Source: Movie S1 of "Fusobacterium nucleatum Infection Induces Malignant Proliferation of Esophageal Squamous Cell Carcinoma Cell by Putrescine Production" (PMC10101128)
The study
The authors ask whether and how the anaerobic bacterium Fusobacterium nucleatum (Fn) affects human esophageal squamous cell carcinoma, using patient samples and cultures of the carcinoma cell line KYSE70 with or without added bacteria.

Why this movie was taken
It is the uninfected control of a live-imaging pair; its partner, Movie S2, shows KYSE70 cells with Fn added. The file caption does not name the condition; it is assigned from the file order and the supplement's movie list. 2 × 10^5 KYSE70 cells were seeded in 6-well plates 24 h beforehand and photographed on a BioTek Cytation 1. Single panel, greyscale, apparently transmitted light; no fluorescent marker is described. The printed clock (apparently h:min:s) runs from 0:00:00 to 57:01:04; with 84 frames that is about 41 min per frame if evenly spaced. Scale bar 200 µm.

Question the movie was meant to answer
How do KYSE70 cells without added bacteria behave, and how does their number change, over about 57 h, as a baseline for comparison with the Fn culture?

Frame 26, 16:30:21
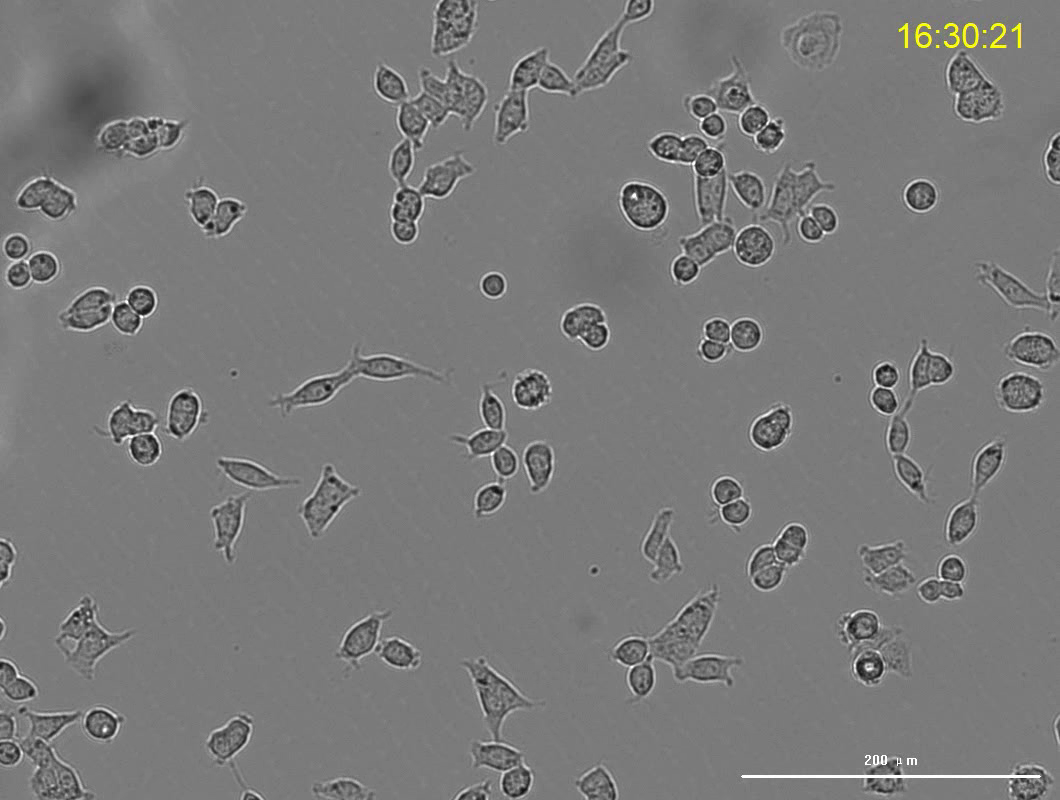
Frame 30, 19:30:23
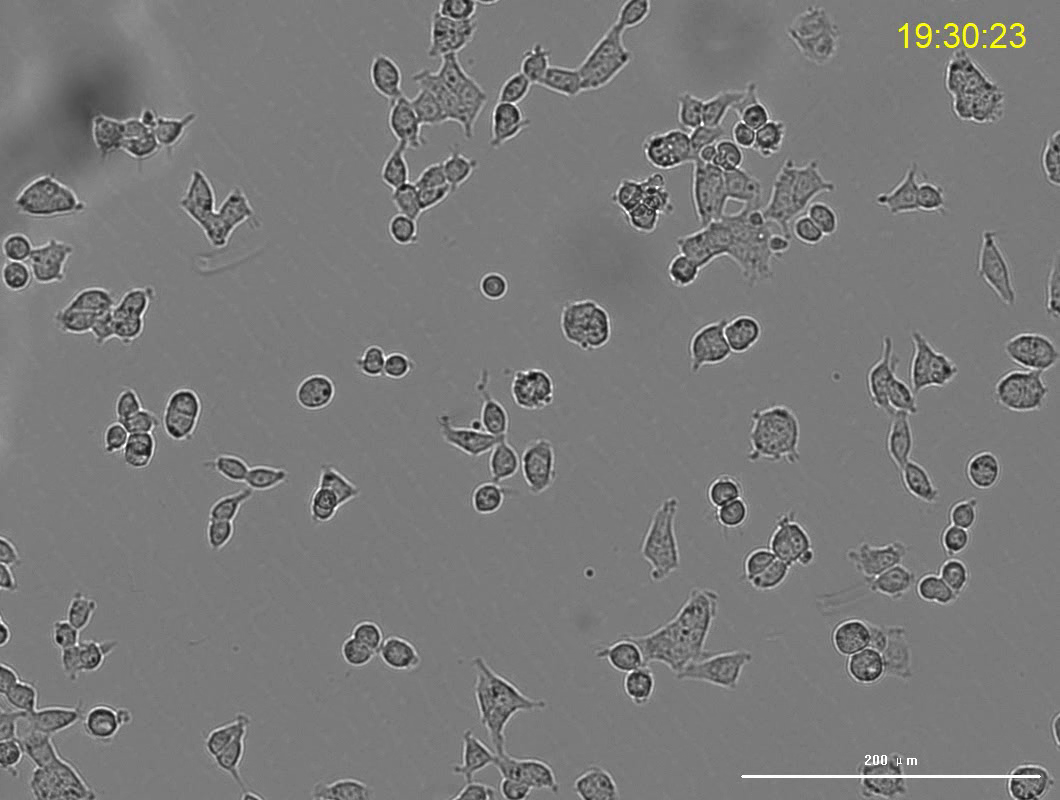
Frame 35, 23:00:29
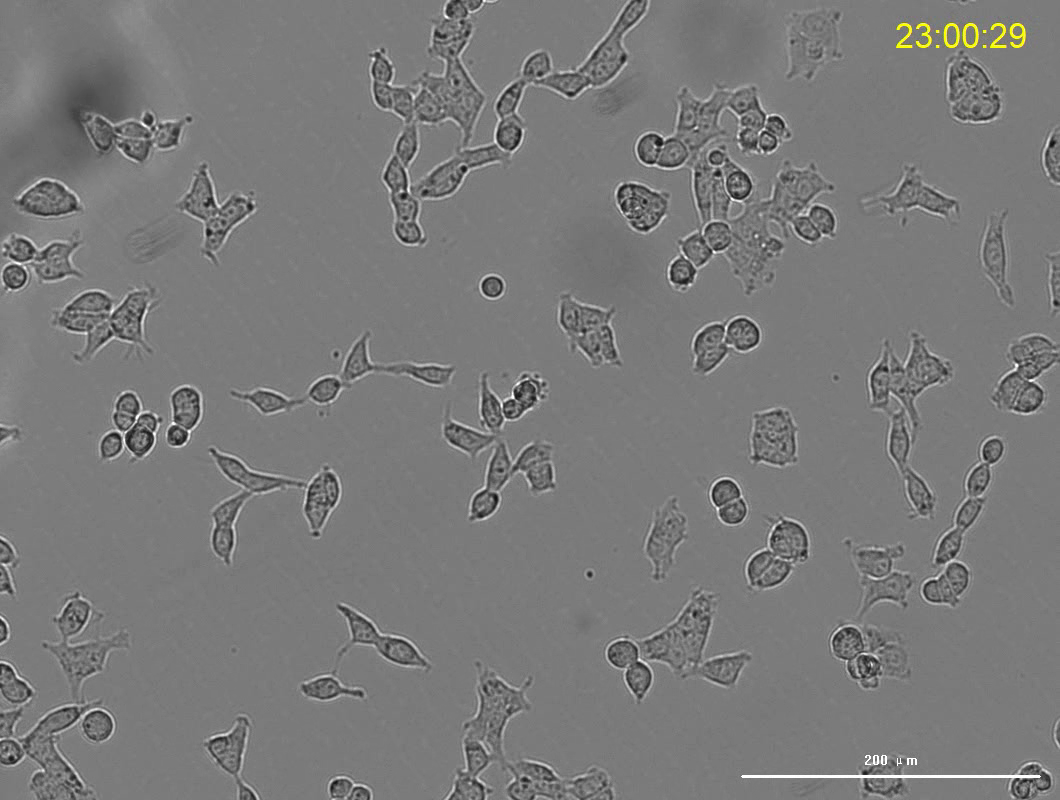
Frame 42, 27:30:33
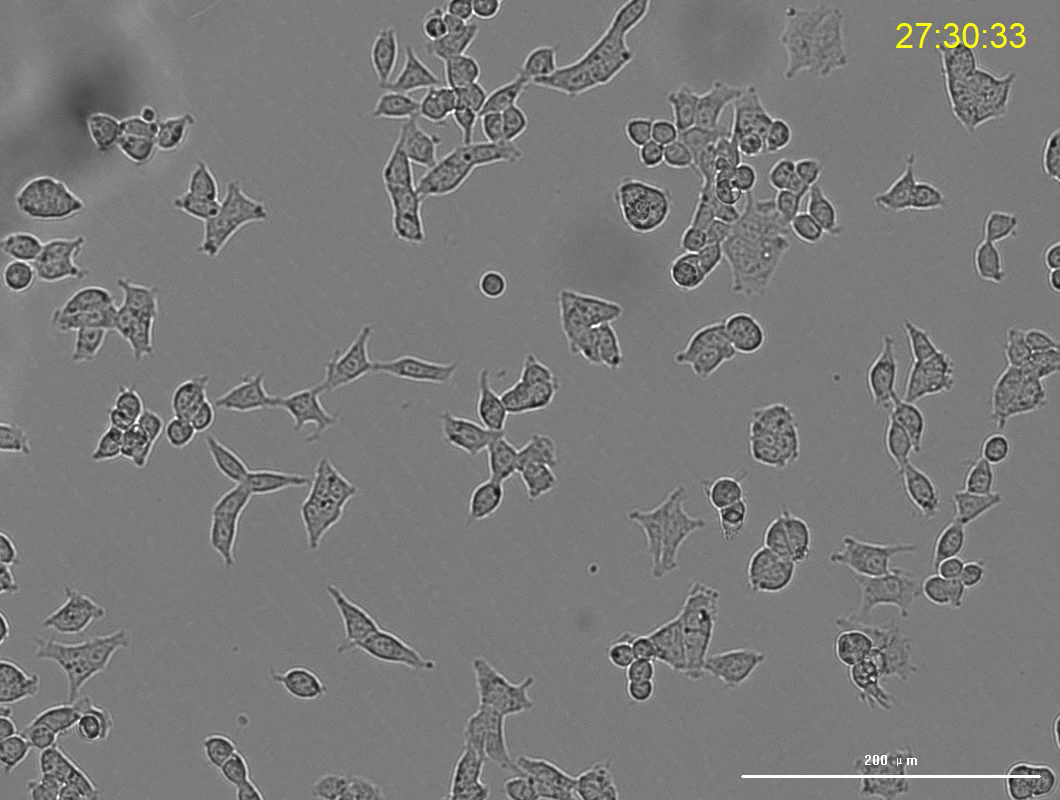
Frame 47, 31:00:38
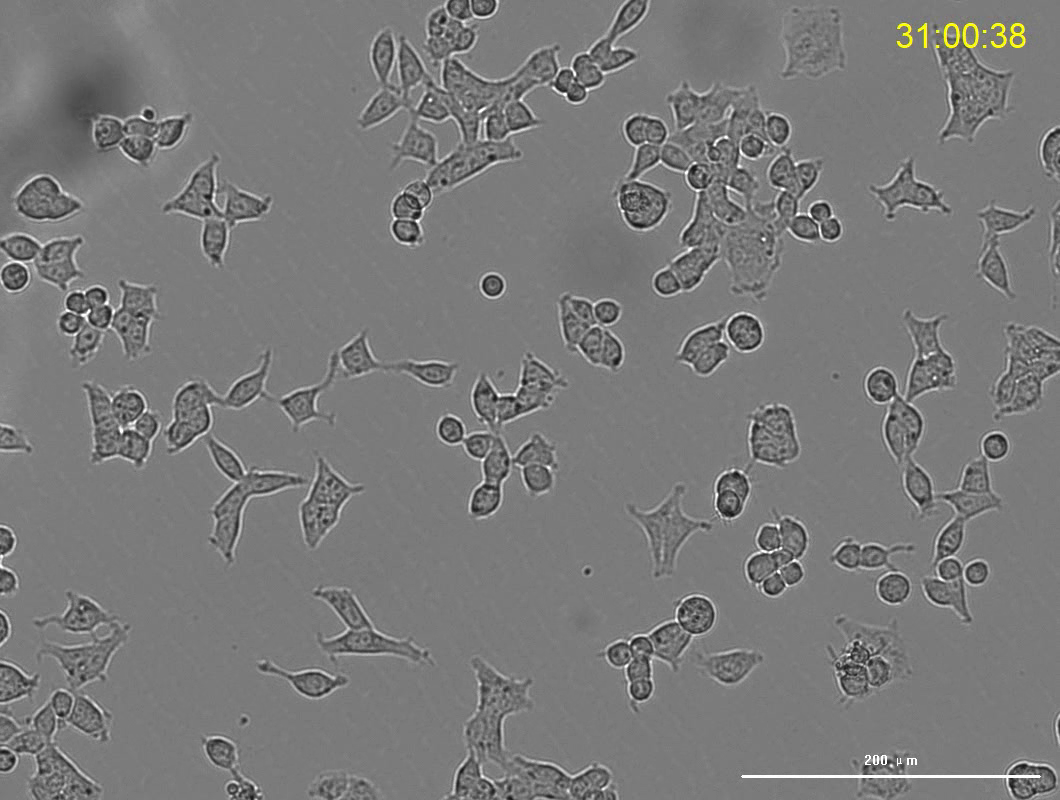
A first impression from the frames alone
One lineage repeatedly cleaves into three or four bodies and then looks like fewer cells again. Seen: the left cell of the pair splits at 16.5 h, giving three bodies in the group, but only two are clear at 18.5 h. At 32 h the spread cell becomes three bodies, and at 35.5 h the adjoining sphere also appears as about three. By 40.5 h only two broad, smooth arms forming a V are evident. At 51.5 h the lower arm becomes about four bodies, and by 53.5 h most again look merged. Three rounds about 15-20 h apart therefore leave few visible borders. Inference: recurrent, partly abortive or multipolar cytokinesis could build large multinucleate cells with a near-normal cycle clock. This would also help explain why population doubling (about 30 h) is slower than the clearest cell cycles. The main alternative is tight cohesion that hides borders after spreading, which misled the notes before.

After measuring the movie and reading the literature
Sticky sister cells hide borders, not failed division
A small family of cancer cells seems to split into three or four and then melt back into fewer, but frame by frame the divisions we could resolve are ordinary two-way splits at slightly different times, most likely by sisters pressed so tightly together that their borders fade between divisions.

The tests that would settle this, a membrane label and a DNA label, cannot be run on an unlabelled movie. What follows rests on shape and timing in one lineage.

The first reader saw a pair of uninfected KYSE70 cells cleave into three or four bodies and then look like fewer, three times over, and suggested failed or multipolar division. The changing number of visible bodies is real. Failed division is not supported.

I looked at the group closely, with times from the printed clock. I could resolve 9 divisions. In 7 of 9 a whole cell becomes two; in the other two the pair appears between frames. The left cell splits at 16.0 h and its border is nearly gone at 17.0 h. The right cell, missed before, splits by 18 h. In the next round, the two three-body stages (32 h and 35.5 h) each show one whole cell beside two small ones. In 2 of 2 the whole cell then rounds and divides alone, by 33.5 h and 37.5 h. That is hard to square with a tripolar cleavage or a shared cytoplasm (inference). The third round is staggered too, though some bodies at 51 h could not be assigned. The total of 8 cells is a sum of divisions; 8 bodies are never visible at once.

In the same movie, 3 of 3 bodies chosen by eye lose and regain borders. In the best pair, contrast falls from 28-42 to mostly 14-18, then returns to 26-34 before division. The likeliest cause, not shown directly, is tight cohesion hiding living sisters (about 85 percent).

Several results do not help. The contrast measure failed for the right-hand cell, and its null overlaps the signal in some control frames. The divided pair at 35.5 h measures only about half the volume of its undivided sister. One frame at 17.0 h shows an unexplained ghost beside the right cell. In Movie S2 only 1 of 5 groups shows border loss and return, by eye, and none shows the full sequence.

This clone cycles in about 16-20 h, so it gives no sign of slowed division; I did not measure population growth. If borders hide elsewhere, counts from outlines would be too low (inference).

The paper cites the movies only for faster growth with bacteria, and Figs 2-4 show no lineage. Adhesion that hides carcinoma cell boundaries is in print, as is a sister stagger near 2 h. Real furrow regression is documented elsewhere. A narrow persisting bridge cannot be excluded (4 percent).

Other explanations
A. Furrow regression to binucleate cells, then tripolar cleavage (first reader), about 0.06. For: borders vanish within 0.5-1.5 h of cleavage; the R sphere is about 1.7-1.9 times its mother's volume (6540-6980 versus about 3580-4040 µm3), which two cohesive cells also predict; the low 0.53 volume ratio could mean unequal products. Against: in 2 of 2 cases the third body divides separately later. Nuclei in one cytoplasm generally enter mitosis together (established knowledge; one search found no direct source).
B. Late abscission failure, sisters joined by a narrow bridge, about 0.04. Untestable here; staggered mitoses argue against free mixing.
C. One sister lying over or inside another, about 0.05. For: overlap at frame 55. Against: that cell divides outside the other at frame 56.
D. Movie artefact, below 0.02. The clock advances in all 84 frames and no frame repeats (differences 3.6-10.4). Steps of 30 or 60 min limit all timings.

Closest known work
Nearest, PMC2775934 (opened, passages): MCF-7 carcinoma cells in very compact E-cadherin colonies; when adhesion was blocked the 'cell boundaries became evident'. Same: cohesion hides borders of cells that persist. Different: protease-induced, breast line, whole colonies. Left as new: only a probable further example in KYSE70, with borders returning around mitosis.
PMC6303304 (opened, passages): sister-cycle difference 2.3 +/- 2.7 h, cycle 19.7 h, non-adherent leukaemia cells. Same stagger size; different cells and method.
PMC2669054 (opened, passages): myxofibrosarcoma furrow stops and reverses, giving binucleate cells. This is the rival's picture, in cells with visible nuclei; here later separate divisions argue against it.
PMC6721694 (opened, passages): heat-stressed cancer cells, cytokinesis failure followed by multipolar division. Superficially similar; here the stagger argues against it.
PMC6849568 (opened, passages): phase-contrast counting of epithelial cells; related method limits only.
PMC4891019 (listing only): cytokinesis regression after chrysotile.

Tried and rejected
Automated body counting merged touching cells, so all counts are by eye. Ridge contrast worked for L and, with overlapping nulls in some frames, for the control pair; it failed for R and did not show border loss in the S2 pair. Two S2 groups were ambiguous and one showed no loss. Sphere-equivalent volumes do not separate one binucleate cell from two cells, and pairs sum unequally. One search found no KYSE70 division-imaging paper. Population doubling was not measured.

